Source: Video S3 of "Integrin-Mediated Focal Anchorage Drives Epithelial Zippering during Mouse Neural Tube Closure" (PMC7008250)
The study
The authors ask how the fusion point between the two neural folds travels along the mouse spine ("zippering"), and what integrin β1 and the basement membrane do in it.

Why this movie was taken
It is one of five live recordings of wild-type embryos at E9.5, to follow surface ectoderm cells near the fusion site in whole cultured embryos. All cells carry membrane tdTomato (unrecombined mTmG reporter), shown in grey. Dorsal view; confocal stacks were processed to isolate the surface ectoderm. Top panel: cell membranes. Bottom panel: same view with some cells near the fusion site coloured by hand to track them; colours are not a marker, and the same colour is used for more than one cell. Stacks were 7 min 30 s apart; 13 frames here. The field was re-centred by hand at each time point, so whole-image shifts may not be real movement. No clock, scale bar or labels.

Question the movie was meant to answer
Do surface ectoderm cells near the fusion site change shape, position or neighbours over time, and how?

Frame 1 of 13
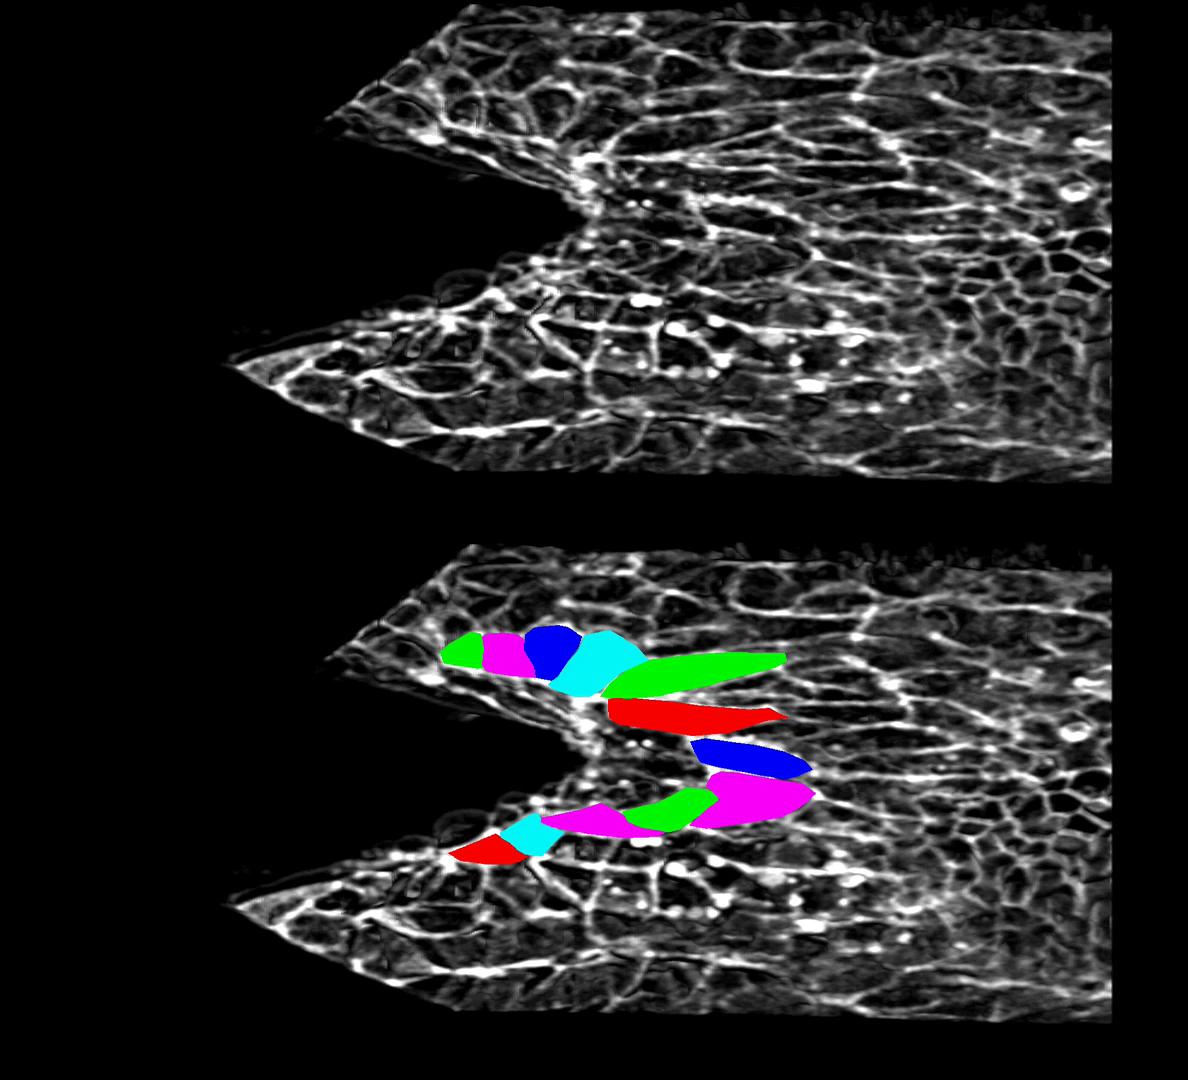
The surface ectoderm is the thin epithelium that will become the skin's outer layer. Here it clothes the tips of two neural folds flanking the still-open posterior neuropore. The folds meet at the fusion point, where the ectoderm from each side joins over the midline. As this point zippers caudally, the neuropore shortens. In other work, the ectoderm at the fold rims carries an actin cable (PMC10618430), and its cells extend protrusions across the gap (PMC4846376). Integrin β1 links such cells to the basement membrane, which could give them a hold while they pull. This wild-type recording tests whether cells near the fusion point change shape, position or neighbours as it advances.

At this moment the neuropore is open and the folds converge on a V-shaped apex. The empty gap is where deeper neural tissue was left out of the extracted surface. Membrane tdTomato outlines every cell but does not report tension or adhesion. Twelve tracked cells form an arc around the apex. Those along the open folds are mostly compact, while most of those over the newly closed midline are elongated along the body axis. That shape is typical of freshly closed midline, but laser ablation in other embryos argues against axial stretching as its cause (PMC10618430), so past rearrangement or active narrowing is more likely. Between the arc and the rim, membranes are crowded and bright, probably narrow or overlapping cell edges. A single frame cannot show whether zippering is under way.

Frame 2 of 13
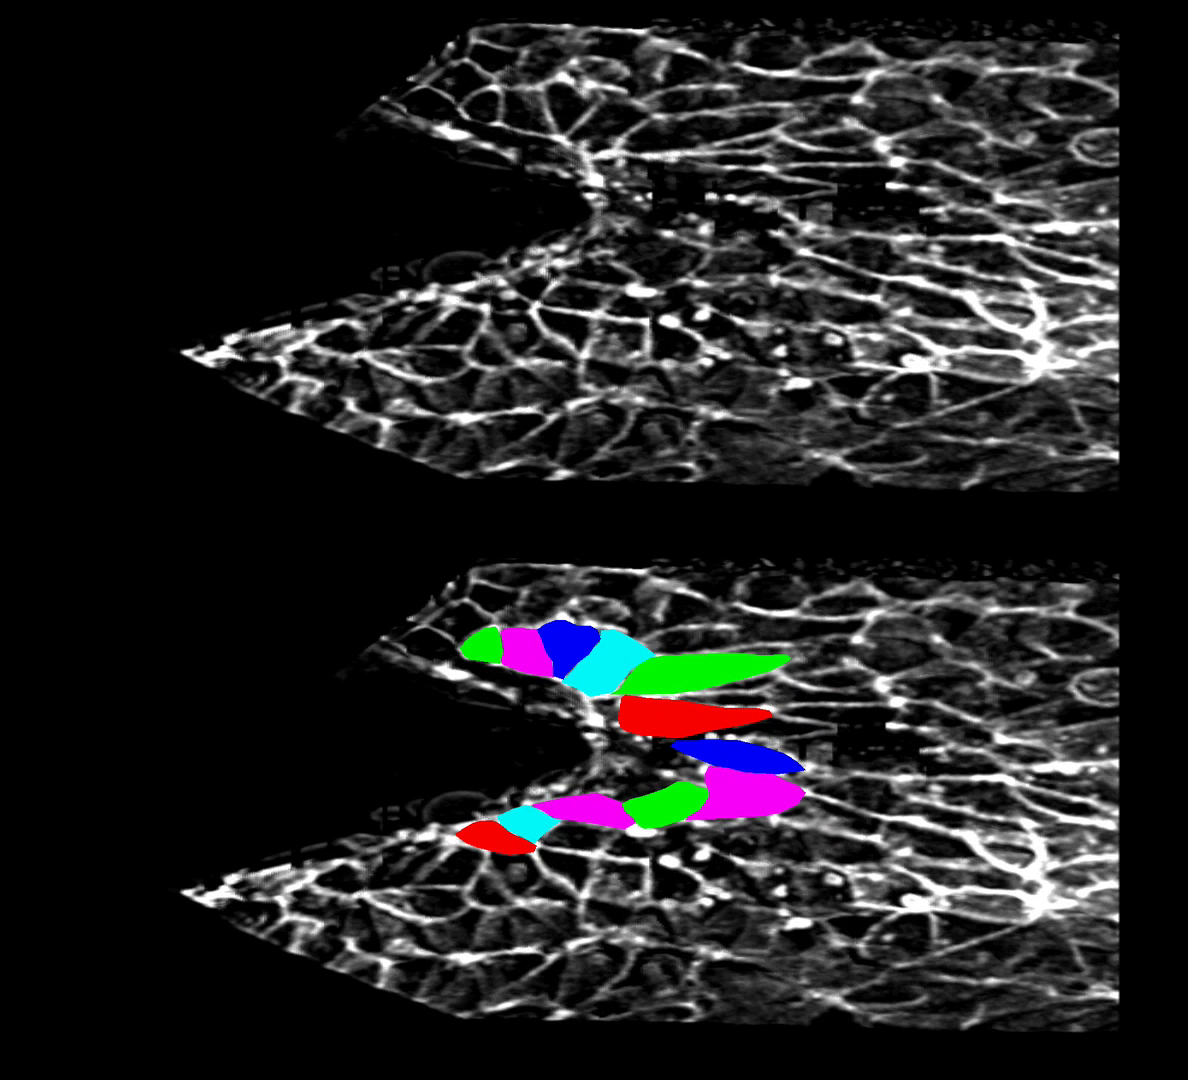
The ectoderm holds together as a sheet while the two folds begin to move differently, and the apex of the neuropore has not visibly advanced over these 7.5 minutes. All twelve tracked cells persist in the same order around the apex, so no neighbour exchange is evident among them. The lower-fold rim cells move inward toward the midline together with the tissue lateral to them, so this is the whole fold coming in rather than cells crawling at the edge. The upper-fold cells instead slip a little toward the closed side. The rows end about 5% closer. Re-centring alone would shift both folds equally, but a slight tilt of the embryo could explain part of the difference.

Shape changes are small and mixed: one long cell beside the apex shortens, while its midline neighbour lengthens slightly, so there is no consistent stretching yet. Intact junctions probably let the cells share load without rearranging.

Farther along the closed spine, long cells now converge on a bright, rosette-like vertex where small polygons appeared before. That swap is too abrupt for remodelling; the extraction probably captured a deeper layer earlier.

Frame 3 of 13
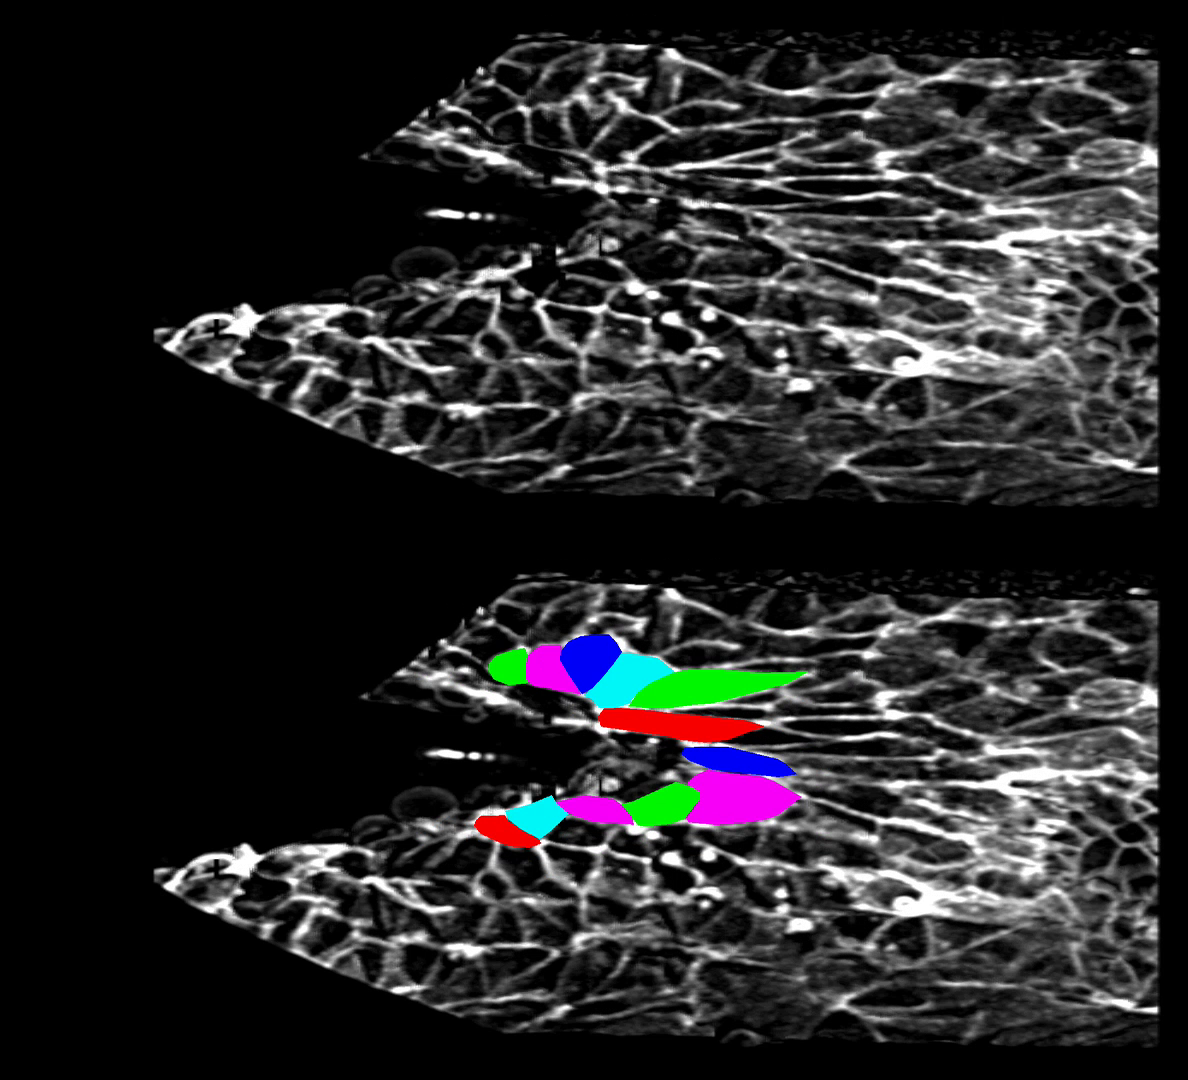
The two folds seem to draw closer at the fusion point. The upper-fold cells move as a group toward the midline and the closed side, while the lower-fold cells stay nearly still, narrowing the space between the tracked rows. Tissue well behind the upper rim shifts too, so this is probably the whole fold moving or the embryo tilting, rather than cells crawling at the edge.

The clearest shape change is in the long cell just below the upper-fold row. It thins, lengthens slightly, and its leading end moves toward the opening, sliding under a more caudal upper-fold cell. Tension along the body axis or squeezing between the approaching folds could do this, though a blurred edge may exaggerate it. Its midline neighbour shortens, so elongation is not general. All twelve cells keep their order.

Membranes at the apex are too tangled to confirm that the fusion point advanced. Small polygons reappear far along the closed spine, supporting a changing extraction depth there.

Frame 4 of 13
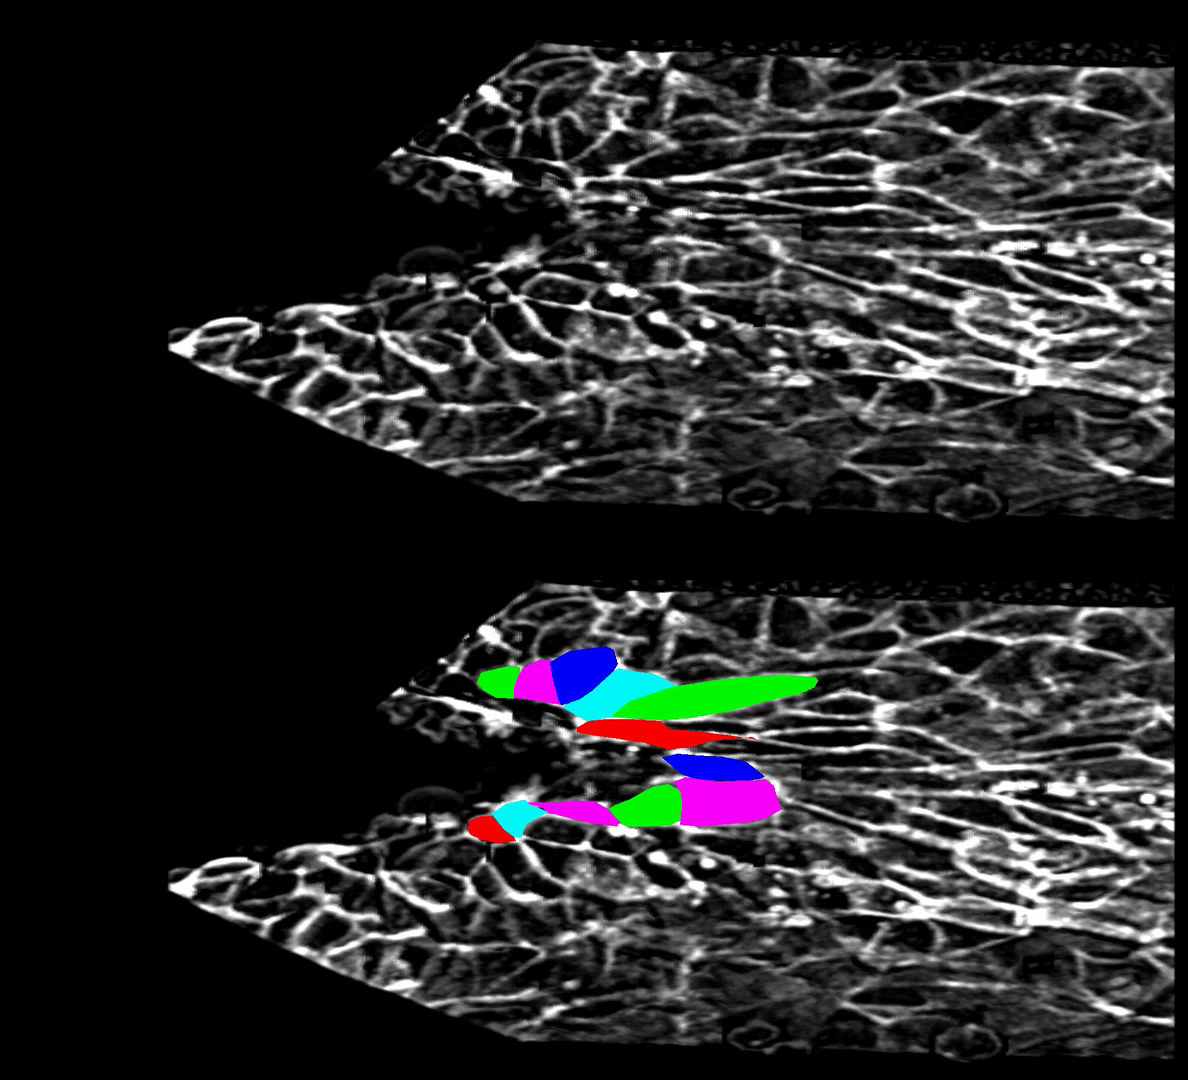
The ectoderm near the fusion point now shifts caudally, toward the opening. Tracked cells on both folds and over the midline move that way, while tissue farther along the closed spine and some landmarks lateral to the lower row barely shift. That difference makes re-centring alone an unlikely explanation, though tilt could contribute. The upper-fold cells' earlier drift toward the closed side reverses, so it was probably not directed movement.

Stretching is uneven. The long upper-fold cell and the thin cell below it both lengthen; the latter's leading end moves caudally while its rear becomes a narrow tail. A lower-rim cell thins and elongates, but the large midline cell shortens and its rear becomes blunt. Local pulling toward the fusion point, with rear junctions still anchored, would explain the lengthening, but not the shortening. All twelve cells keep their order.

Frilly membrane along the upper rim and a bright tuft opposite could be protrusions. The rows draw slightly closer, but no new cell contact across the gap is clear.

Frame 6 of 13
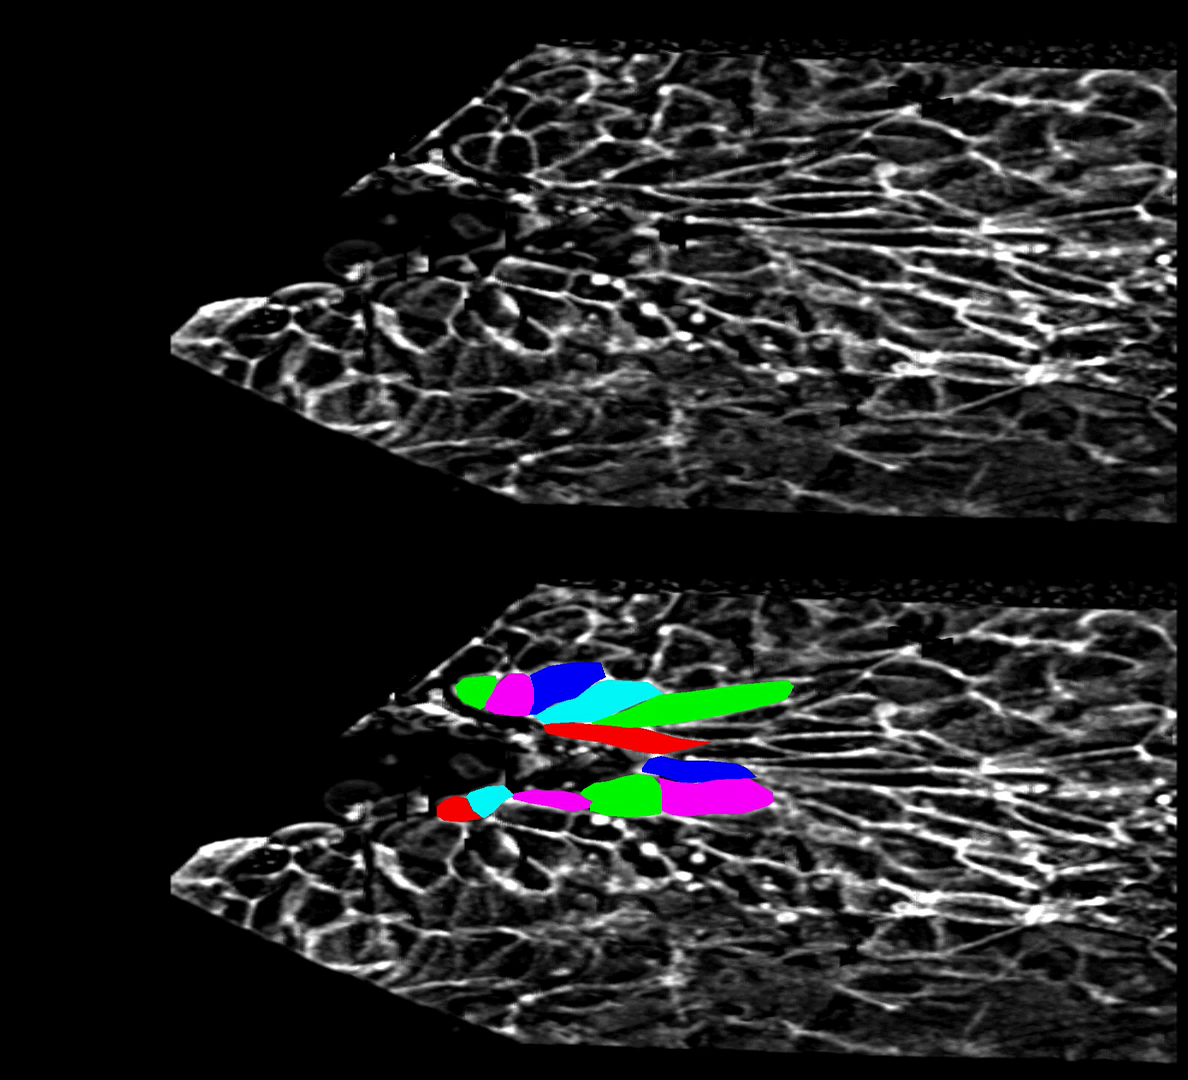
The ectoderm on both folds converges toward the midline while cells around the fusion point keep moving caudally. The gap between the most caudal tracked cells of the two rows narrows by roughly a quarter, faster in the second half of this interval. The folds close from opposite directions, and vertices over the closed spine barely move, so re-centring cannot explain this. Membrane at the apex shifts caudally by about one rim-cell length, farther than the cells beside it, which fits the zipper passing along the rims, although patchy surface extraction makes new contacts uncertain.

The thin cell below the upper-fold row moves in two steps: its leading end advances while its tail stays put, then the tail shortens. That supports temporary rear anchorage followed by release, although a fading tail tip could mimic it.

Both tracked midline cells lengthen as their leading ends outpace their rears; the large one also narrows, reversing its earlier shortening. Narrowing along with lengthening could be active constriction as well as passive pull. The slender midline cell's front now comes to lie along the compact lower-fold cell, probably a gained contact, though the outlines here are faint. No tracked cell visibly loses a neighbour. The upper rim's frills are less visible, so their fate is unclear.

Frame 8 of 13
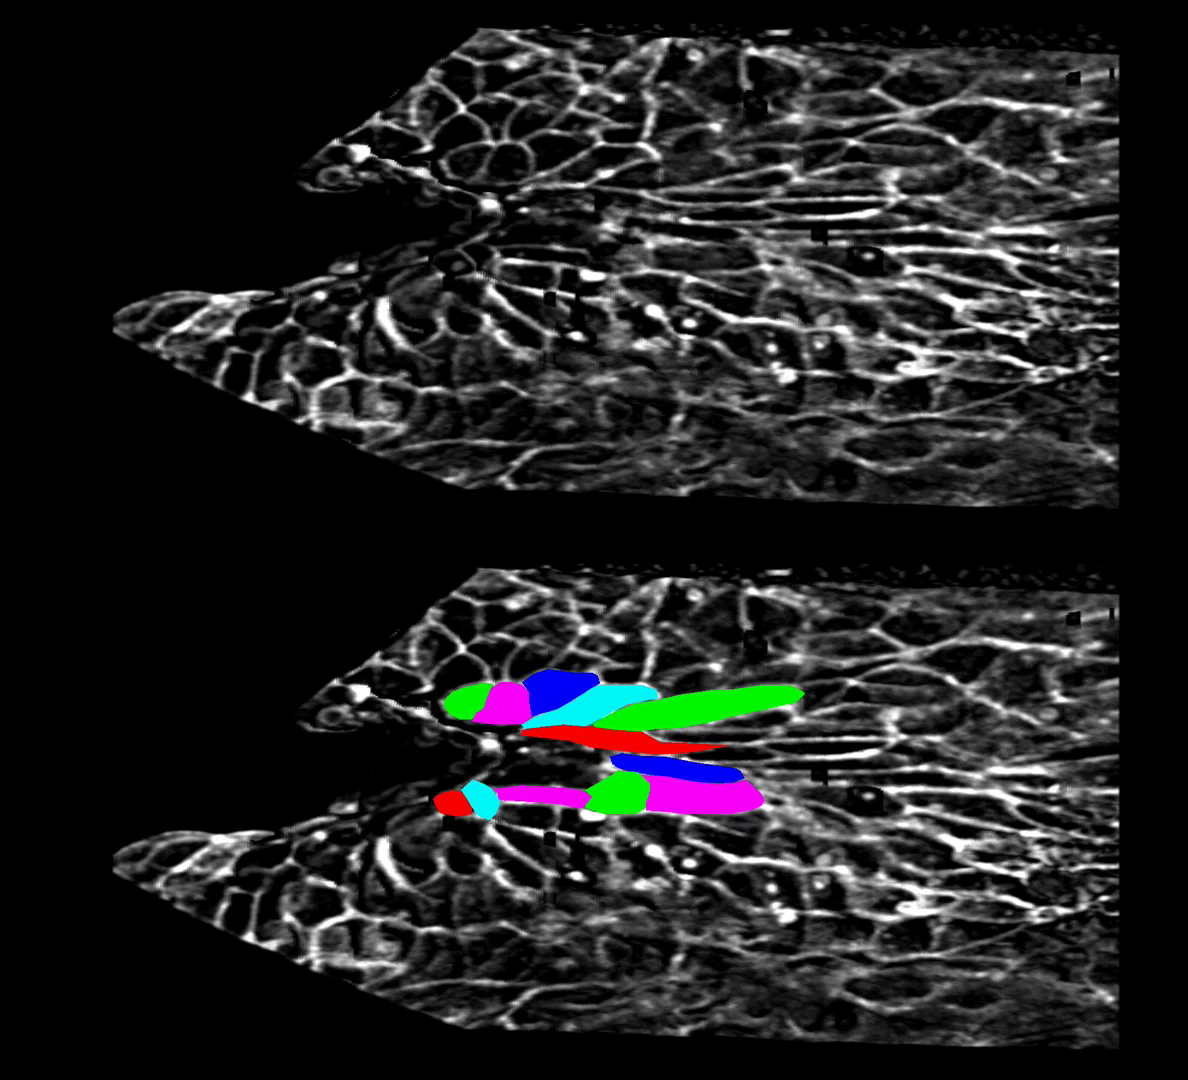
The fusion point advances along the rims while the folds keep closing. A curved membrane now clearly links the two rims, and it lies roughly one rim-cell length caudal to the apex membrane seen before. The most caudal tracked cells beside it shift much less, so the join is moving past these cells rather than merely carrying them along, although cleaner extraction also exposes this apex better. Those two cells come about a sixth closer, mostly through the upper fold moving inward.

The thin cell below the upper row lengthens by about a quarter, mainly late, as its leading end advances and its tail extends rostrally. That regained tail weakens my earlier anchorage-and-release reading; its shortening may have been fading. The slender midline cell also elongates, its front sliding along its compact neighbour, which shortens. On the lower rim, a narrow cell stretches caudally while its rear stays put. Such pairing suggests cells deform against one another, without visible neighbour exchange among the tracked cells.

Untracked lower-fold cells fan toward the apex in a partly rosette-like pattern, already recognisable before this interval and now clearer. It resembles the semi-rosette described at the mouse zippering point, which in other work depends on integrin anchorage (PMC10618430).

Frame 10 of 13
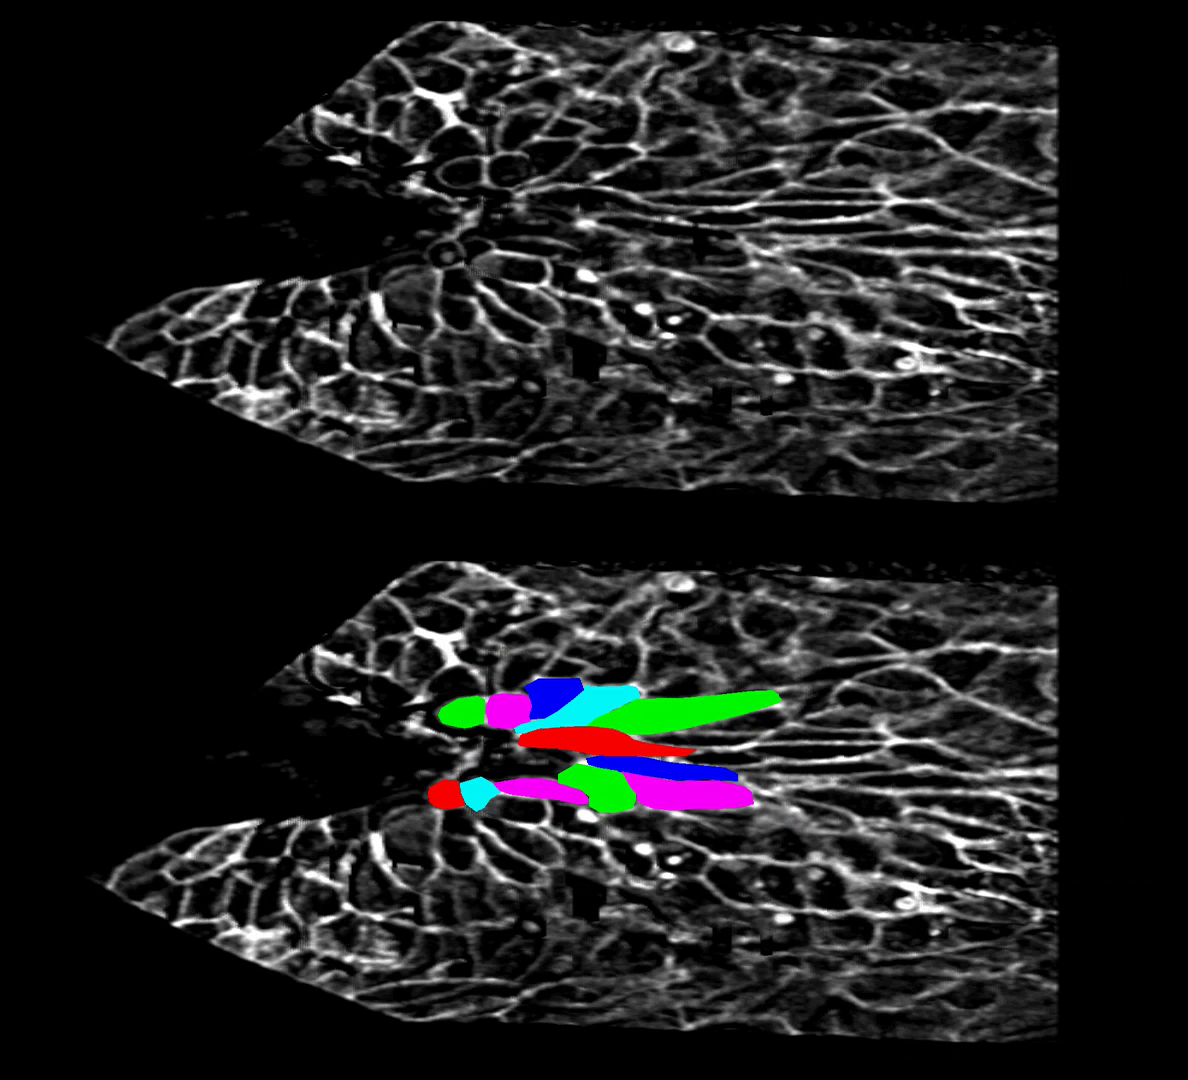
Zippering continues as the join between the folds moves past rim cells. The membrane bridging the rims thickens, then shifts caudally by about half a rim-cell length, while closed-spine landmarks stay put and the rim cells beside it hardly move along the axis. The bridge therefore now lies level with the most caudal tracked cells, although its blurred outline hides which cells touch. Those two cells come roughly a fifth closer, now with both folds moving inward.

Stretching shifts to the midline and lower-fold side. The slender midline cell steadily lengthens by about one-seventh as its front outruns its rear. Its compact neighbour reverses its shortening and wedges caudally along the narrow lower-rim cell. Several upper-fold cells shorten instead, and the thin cell loses its tail again, so its lengthening was not sustained.

Neighbouring cells probably deform in turn as they are drawn toward the fusion point. Contacts lengthen and slant, but the tracked cells keep their order, so deformation and joint movement explain this better than intercalation. The cells meeting across the midline may still be changing partners under the bridge, where outlines are lost.

